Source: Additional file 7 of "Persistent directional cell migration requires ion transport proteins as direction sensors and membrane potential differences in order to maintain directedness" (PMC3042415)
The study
The authors apply a direct-current electric field to two bone cell types in culture, rat calvarial osteoblasts (which migrate toward the cathode) and human SaOS-2 osteosarcoma cells (toward the anode). They ask whether membrane ion transporters, namely Na,K-ATPase and the Na+/H+ exchangers NHE1 and NHE3, play a part in directional migration.

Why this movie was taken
It is the live pH imaging of the calvarial osteoblasts. Cells were loaded with BCECF-AM, a ratiometric dye for intracellular pH (excited at 490 and 440 nm, emission 530 nm; the 490 nm signal rises with pH). By the methods, cells had 5 h of field, then dye in HBSS, and imaging with further 0.5 V/mm stimulation. Inverted fluorescence microscope, 40X objective. Single panel, shown in green-cyan; whether this is a merge of both excitations is not stated. The caption gives one image every 9 s for 25 min, but the file has only 30 frames, so the real frame spacing is uncertain. No clock, scale bar or field direction is marked.

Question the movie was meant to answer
Does the pH dye signal vary across these cells or over time in an electric field, and if so, where?

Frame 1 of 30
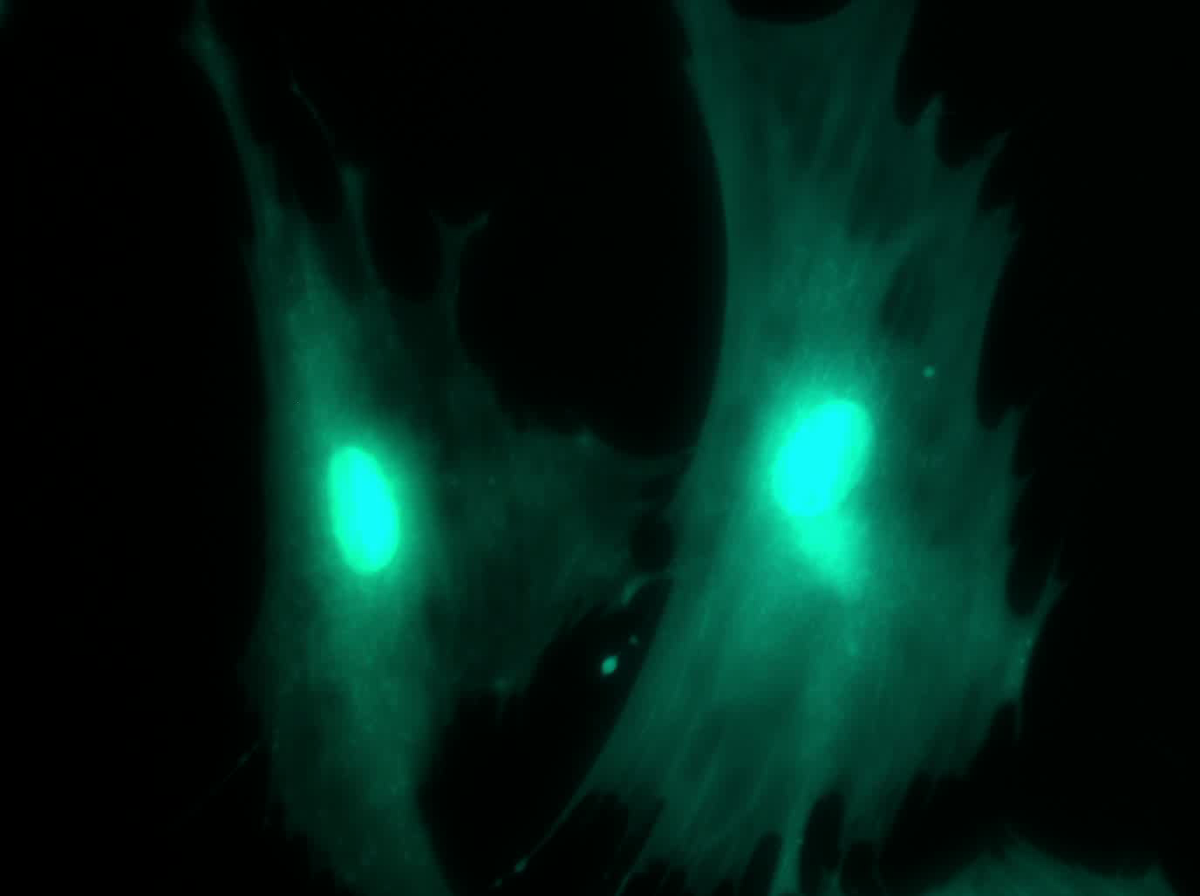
These calvarial osteoblasts, bone-forming cells that crawl by gripping the substrate and extending thin lamellae, are alive and well spread after hours in the field. Esterases inside them have cleaved BCECF-AM and trapped the dye, so their membranes are intact. Osteoblast metabolism constantly makes acid; NHE1 exports protons in exchange for sodium, using the gradient that Na,K-ATPase maintains. In other migrating cells, NHE1 gathers at the leading edge and raises pH there, which favours actin and adhesion turnover. The experiment asks whether a field that steers these cells also polarizes their pH.

At this point neither of the two main cells shows an obvious brighter rim on one side. Dye signal peaks over the nuclei, which are saturated, with a further patch beside the nucleus in the broader cell, and falls off into the thin lamellae. That probably reflects cell thickness and dye accumulation as much as pH, since no ratio is shown. The broader cell has one smooth, concave edge and an opposite edge scalloped between pointed tips, probably adhesion sites under contractile tension; the slimmer cell spreads a faint sheet toward it. With the field direction unmarked, neither edge can be called cathodal, and one frame cannot show which is advancing.

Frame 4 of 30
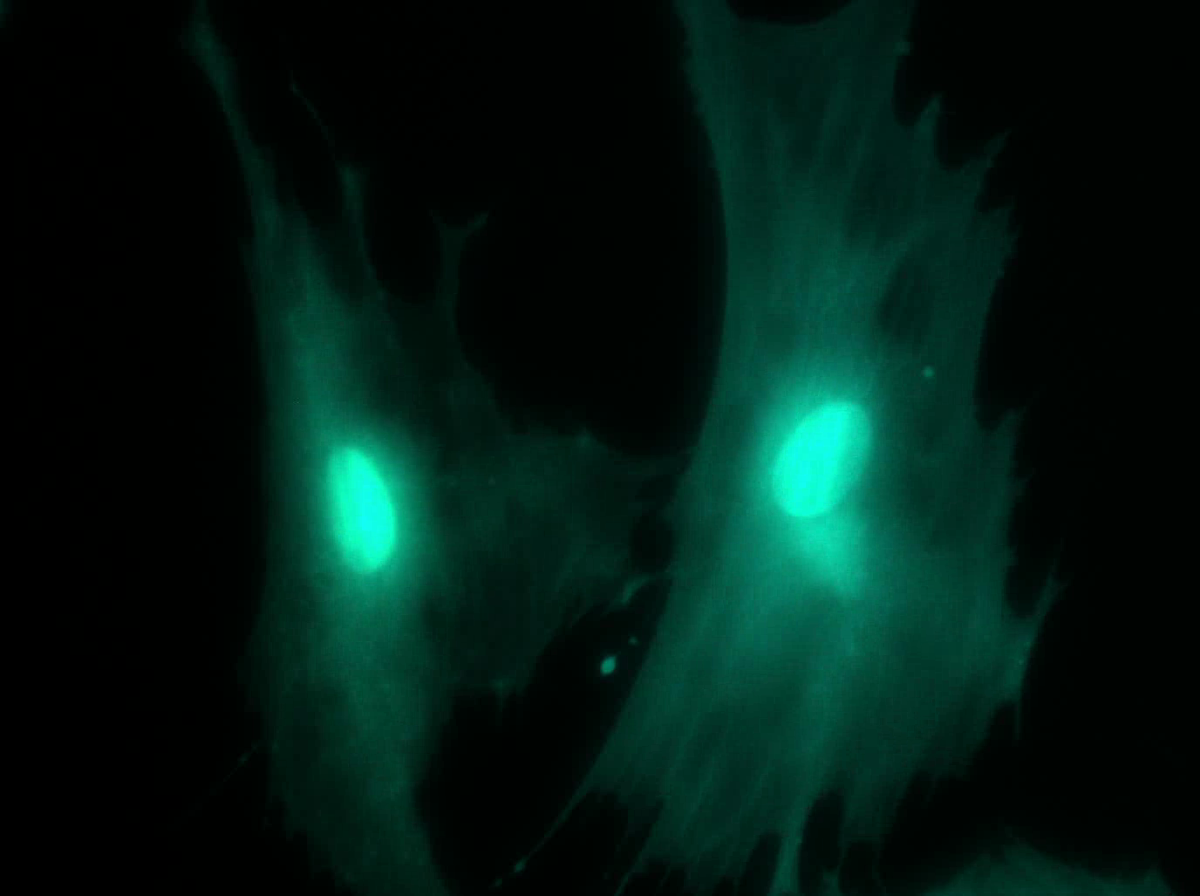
Both osteoblasts lose dye signal together over this interval, by about a sixth in three frames, while their outlines barely move. The fall is stepwise from frame to frame and reaches the nuclei, the patch beside the broader cell's nucleus and the thin lamellae alike, so the whole cell is involved rather than one side. The nuclei have come partly out of saturation, so their real loss is larger than it looks.

A falling 490 nm signal could mean that the cytoplasm is acidifying, for instance if proton export lags behind metabolic acid production. However, photobleaching or leakage of BCECF would dim both cells in the same way, and bleaching is the simpler explanation for a decline that starts with imaging. Only the 490/440 ratio would separate these.

The scalloped tips stay anchored, with no clear advance or retraction. The broader cell's membrane is starting to bleb: a small round knob appears at the upper end of its scalloped edge by frame 3 and is larger at frame 4, and the upper concave edge turns slightly bumpy. A bleb forms where membrane lifts off the actin cortex and contractile pressure pushes cytoplasm beneath it, so a local failure of that attachment is likely. The knob's dye reflects this bulge rather than a polarized pH response.

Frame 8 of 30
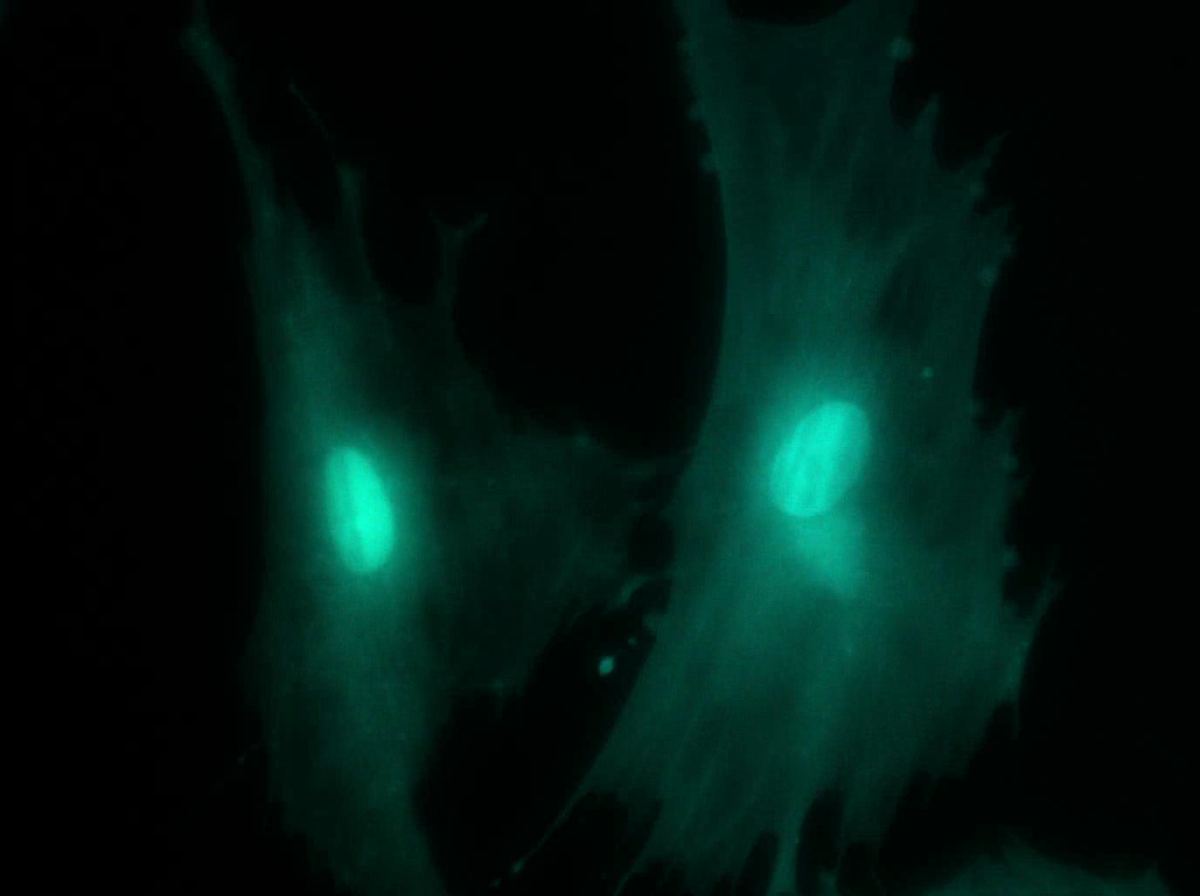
Blebbing now spreads along the broader osteoblast: the first bulge at the upper end of its scalloped edge keeps growing, and small, dye-filled round blebs appear one after another farther along that edge and on the upper part of the smooth concave edge, while its adhesion tips hold. They stand out against the thin lamella probably because they are thicker, not more alkaline. They arise on opposite sides, which argues against a purely one-sided response to the field. Light-induced damage from the excited dye is a plausible cause; acid or ionic stress is another.

Dye signal keeps falling in both cells, to about two thirds of its starting level and slightly more gradually now, with the nuclei still brightest and no side spared. That remains consistent with bleaching, leakage or general acidification. The slimmer cell shows no clear blebbing, and neither cell has advanced.

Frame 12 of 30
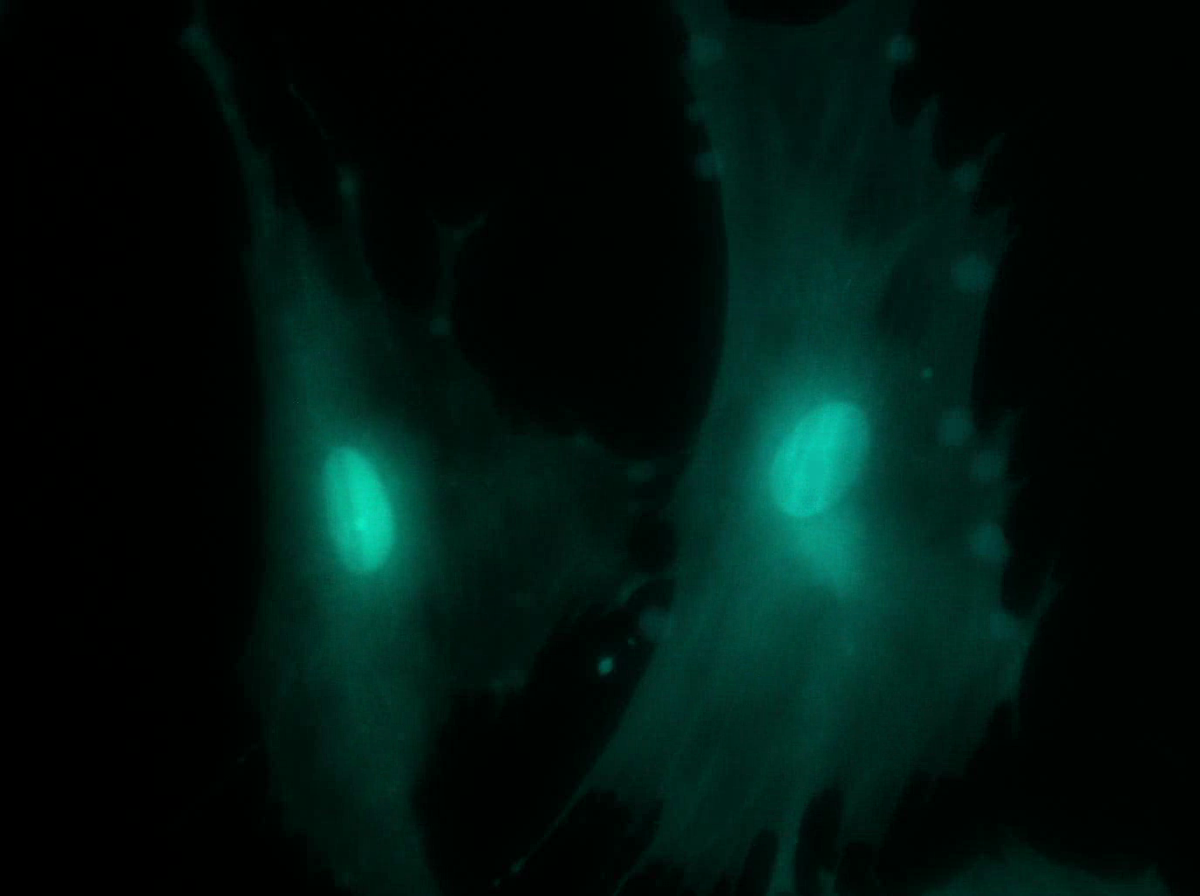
The broader osteoblast's blebs are now swelling without retracting. Along the scalloped edge, individual blebs enlarge steadily from points into round, soft-edged bulges, new ones join them, and none clearly shrinks. In other cells, a healthy bleb expands for tens of seconds, then rebuilds an actin cortex and is pulled back by myosin. Persistent growth suggests that this repair is failing, probably because of light damage or ionic or energy stress, though the uncertain frame spacing limits that comparison.

The slimmer osteoblast is now affected too, with small rounded swellings along its thin processes and at the sheet facing its neighbour. A response shared by both cells points to a common stress. The scalloped edge carries most of the large blebs, but others grow on the concave side, so a field effect is not established.

Adhesion tips still hold and neither cell migrates. Dye signal keeps declining in nuclei and cytoplasm alike, with no pH gradient across either cell discernible.

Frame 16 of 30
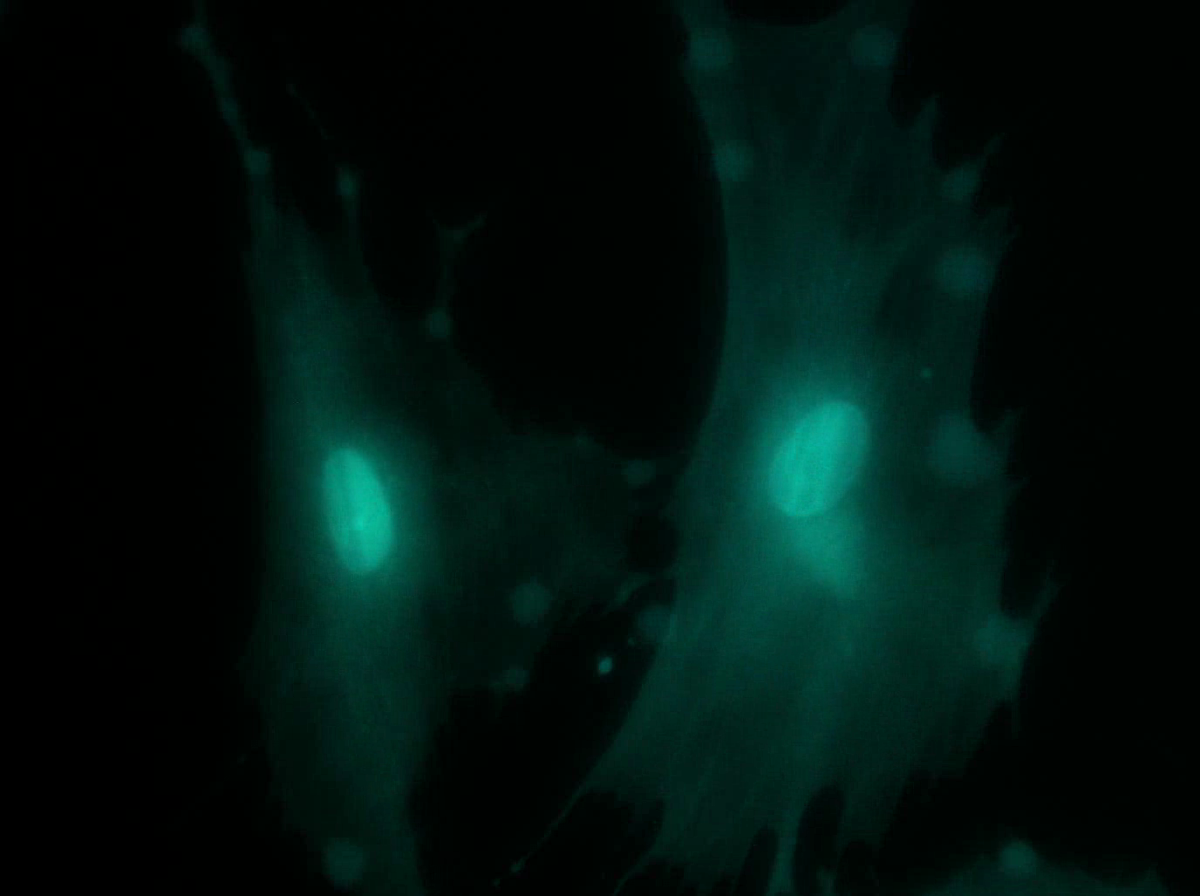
Two of the broader osteoblast's blebs now fuse, and a third is lost. On the scalloped side, the upper two of three neighbouring blebs join into one large pear-shaped bulge between frames 14 and 15, which requires membrane to be loose from the cortex between them. In the same step the third bleb, set apart from them, loses nearly all its dye; having no visible link to the fused bulge, it probably collapsed or ruptured. Another bleb enlarges near the lower tips.

Several blebs also shift inward from the margins, and the slimmer cell swells new ones within its thin sheet and near its lower end, so detachment probably includes the upper membrane. Being dye-filled, these are not vacuoles of outside fluid. A third osteoblast, at the field's edge, now blebs too, strengthening the case for a shared stress such as light damage.

Adhesion tips hold, and neither cell migrates. Dye loss continues at about 3% per frame in both cells until frame 15, but from 15 to 16 it nearly stops in the broader cell's body while the slimmer cell keeps dimming. Bleaching shared by both cells cannot explain that difference. Following a bleb's loss, it may mark a change inside this one cell, possibly a rise in pH.

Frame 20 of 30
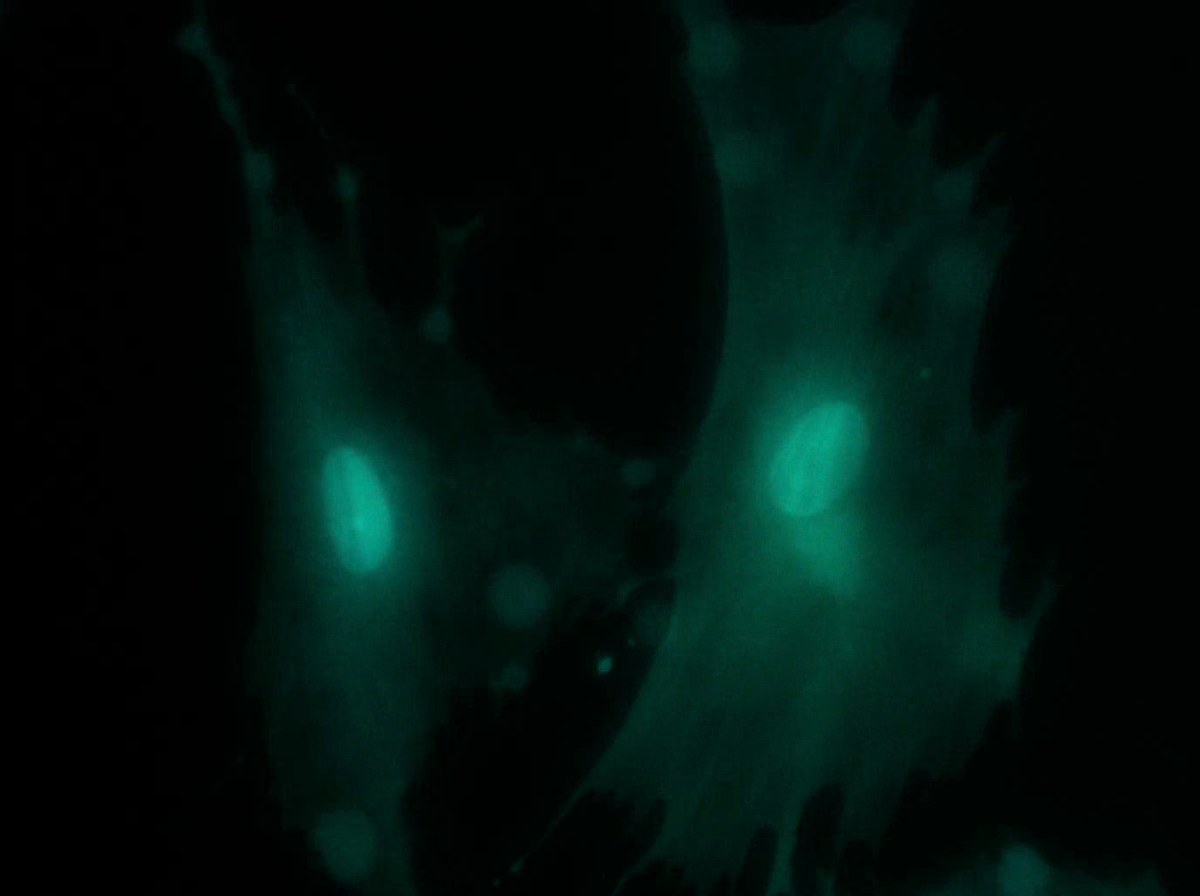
The broader osteoblast loses its largest bleb and, around the same time, its dye signal briefly stops falling. The fused bleb beside the nucleus on the scalloped side vanishes within one frame interval, between frames 16 and 17, without a visible shrinking stage and with no neighbour swelling to take it up. Rupture, or pinching off and floating away, fits better than the gradual actin-driven retraction of a healthy bleb.

The cell body does not dim with it. Its signal stays almost level until frame 17, with the upper arm following about a frame later, and then resumes falling at the old rate; by frame 18 the cell is about 7 to 9% brighter relative to the slimmer cell than before. The slimmer and third cells show no such pause, so lamp changes and shared bleaching are excluded as causes. Dye returning from the lost bleb is not enough, because the total over cell and blebs rises too. A transient rise in pH is a good candidate, perhaps from medium entering a breach that then sealed, or from faster proton export, but dye dequenching could look similar.

Other blebs on this cell spread and fade into the lamella, perhaps because their contents leak or because they bulge out of focus. The slimmer cell's two large blebs still inflate steadily, the one in its sheet by about half in diameter. Adhesion tips hold and neither cell migrates.

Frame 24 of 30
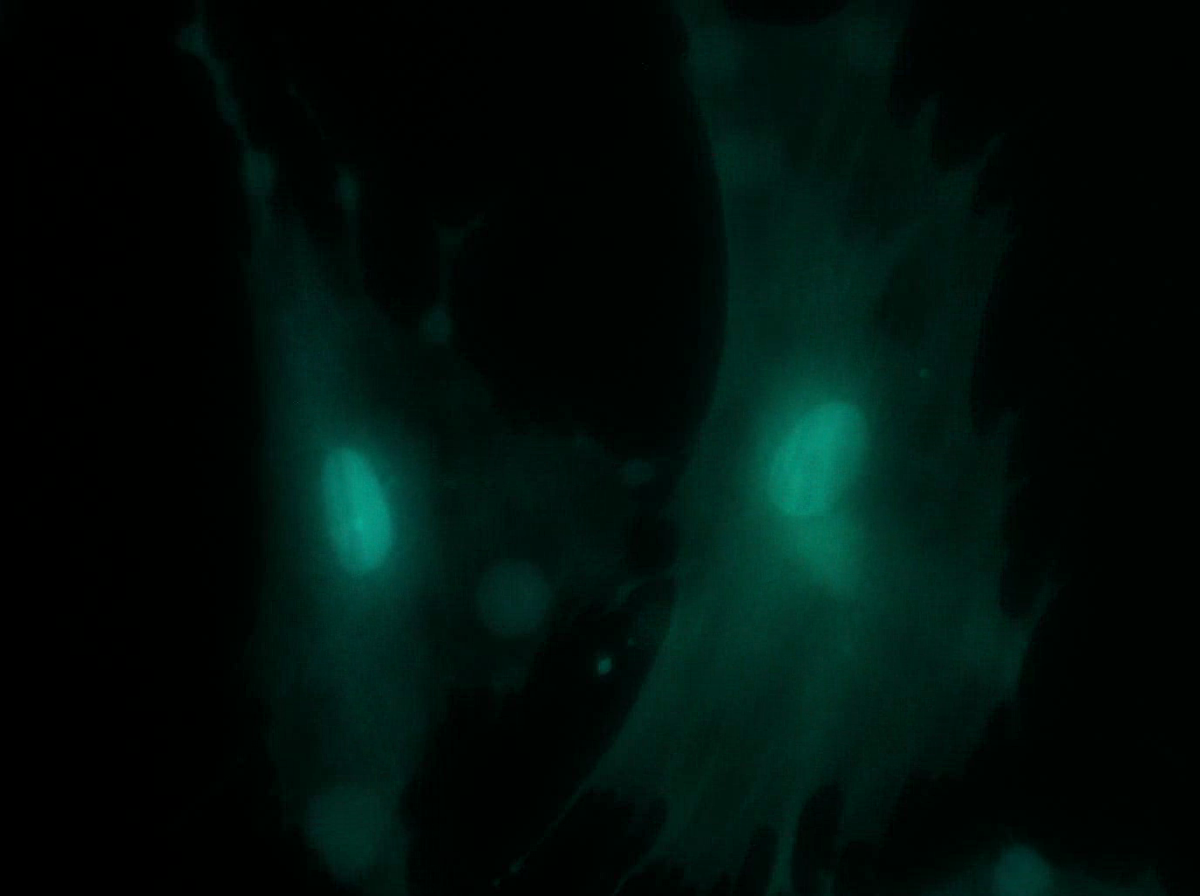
The osteoblasts' blebs now behave in two ways. On the broader cell's scalloped edge, blebs fade away: the one along the upper scalloped edge widens as it dims and is gone by frame 24, without shrinking inward as myosin-driven retraction would make it do. Those at its upper end and on the concave side blur and dim but remain visible. Such spreading and fading fits leakage or dilution of their dye, or bulging out of focus.

The slimmer cell's two large blebs keep inflating instead. The one in its sheet widens by roughly a fifth yet hardly dims while its cell body loses about a tenth of its signal, so it gains dye overall and is probably still fed by cytoplasm, not simply diluted with water. The bleb near its lower end dims no faster than the cell body, and the third cell's bleb also persists.

Adhesion tips hold and neither cell migrates. Dye loss runs at a similar slow pace in the two main cells again, so the broader cell's pause was brief. No new side-to-side difference appears that would suggest field-polarized pH.

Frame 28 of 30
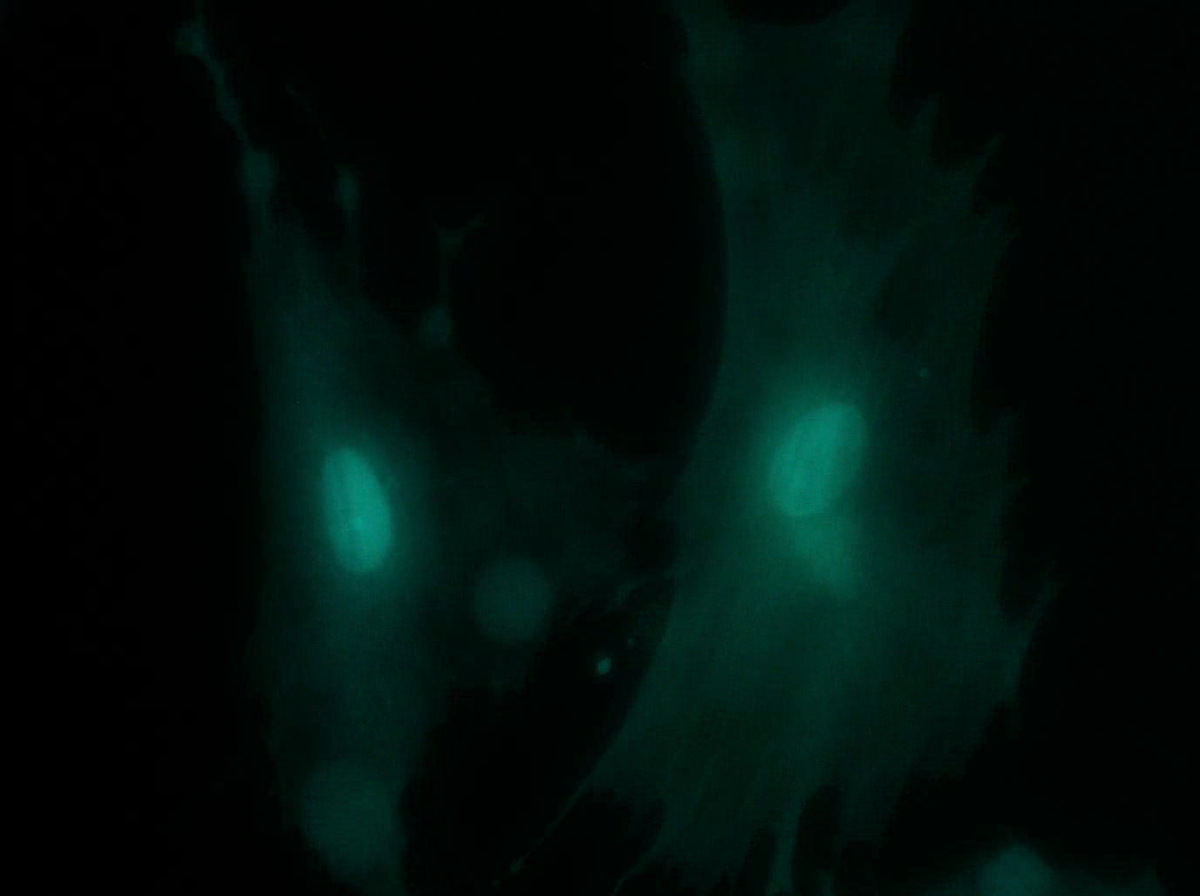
The osteoblasts are settling into a slow, quiet phase: no new blebs are evident, and the existing ones are not retracted. The slimmer cell's bleb in its sheet widens only slightly and dims less than its cell body, so it still shows no dilution of its dye. The bleb near its lower end dims roughly as the cell does, which bleaching alone could explain. The small bleb where its sheet faces the neighbour loses most of its dye within this interval, much faster than the cell, so it is probably emptying or leaking. The third cell's bleb, which had persisted, now broadens and dims a little.

The broader cell's scalloped side is nearly free of distinct blebs, with blurred remnants at its upper end and concave side, and its scalloped tips still hold, so adhesion outlasts the membrane disturbance. Nuclei and cytoplasm lose only about 2% of their dye per frame. This slowing fits bleaching of a shrinking dye pool, but also a pH settling at a new level. Neither cell migrates or develops a new side-to-side difference; without the ratio, a subtle pH gradient cannot be excluded.

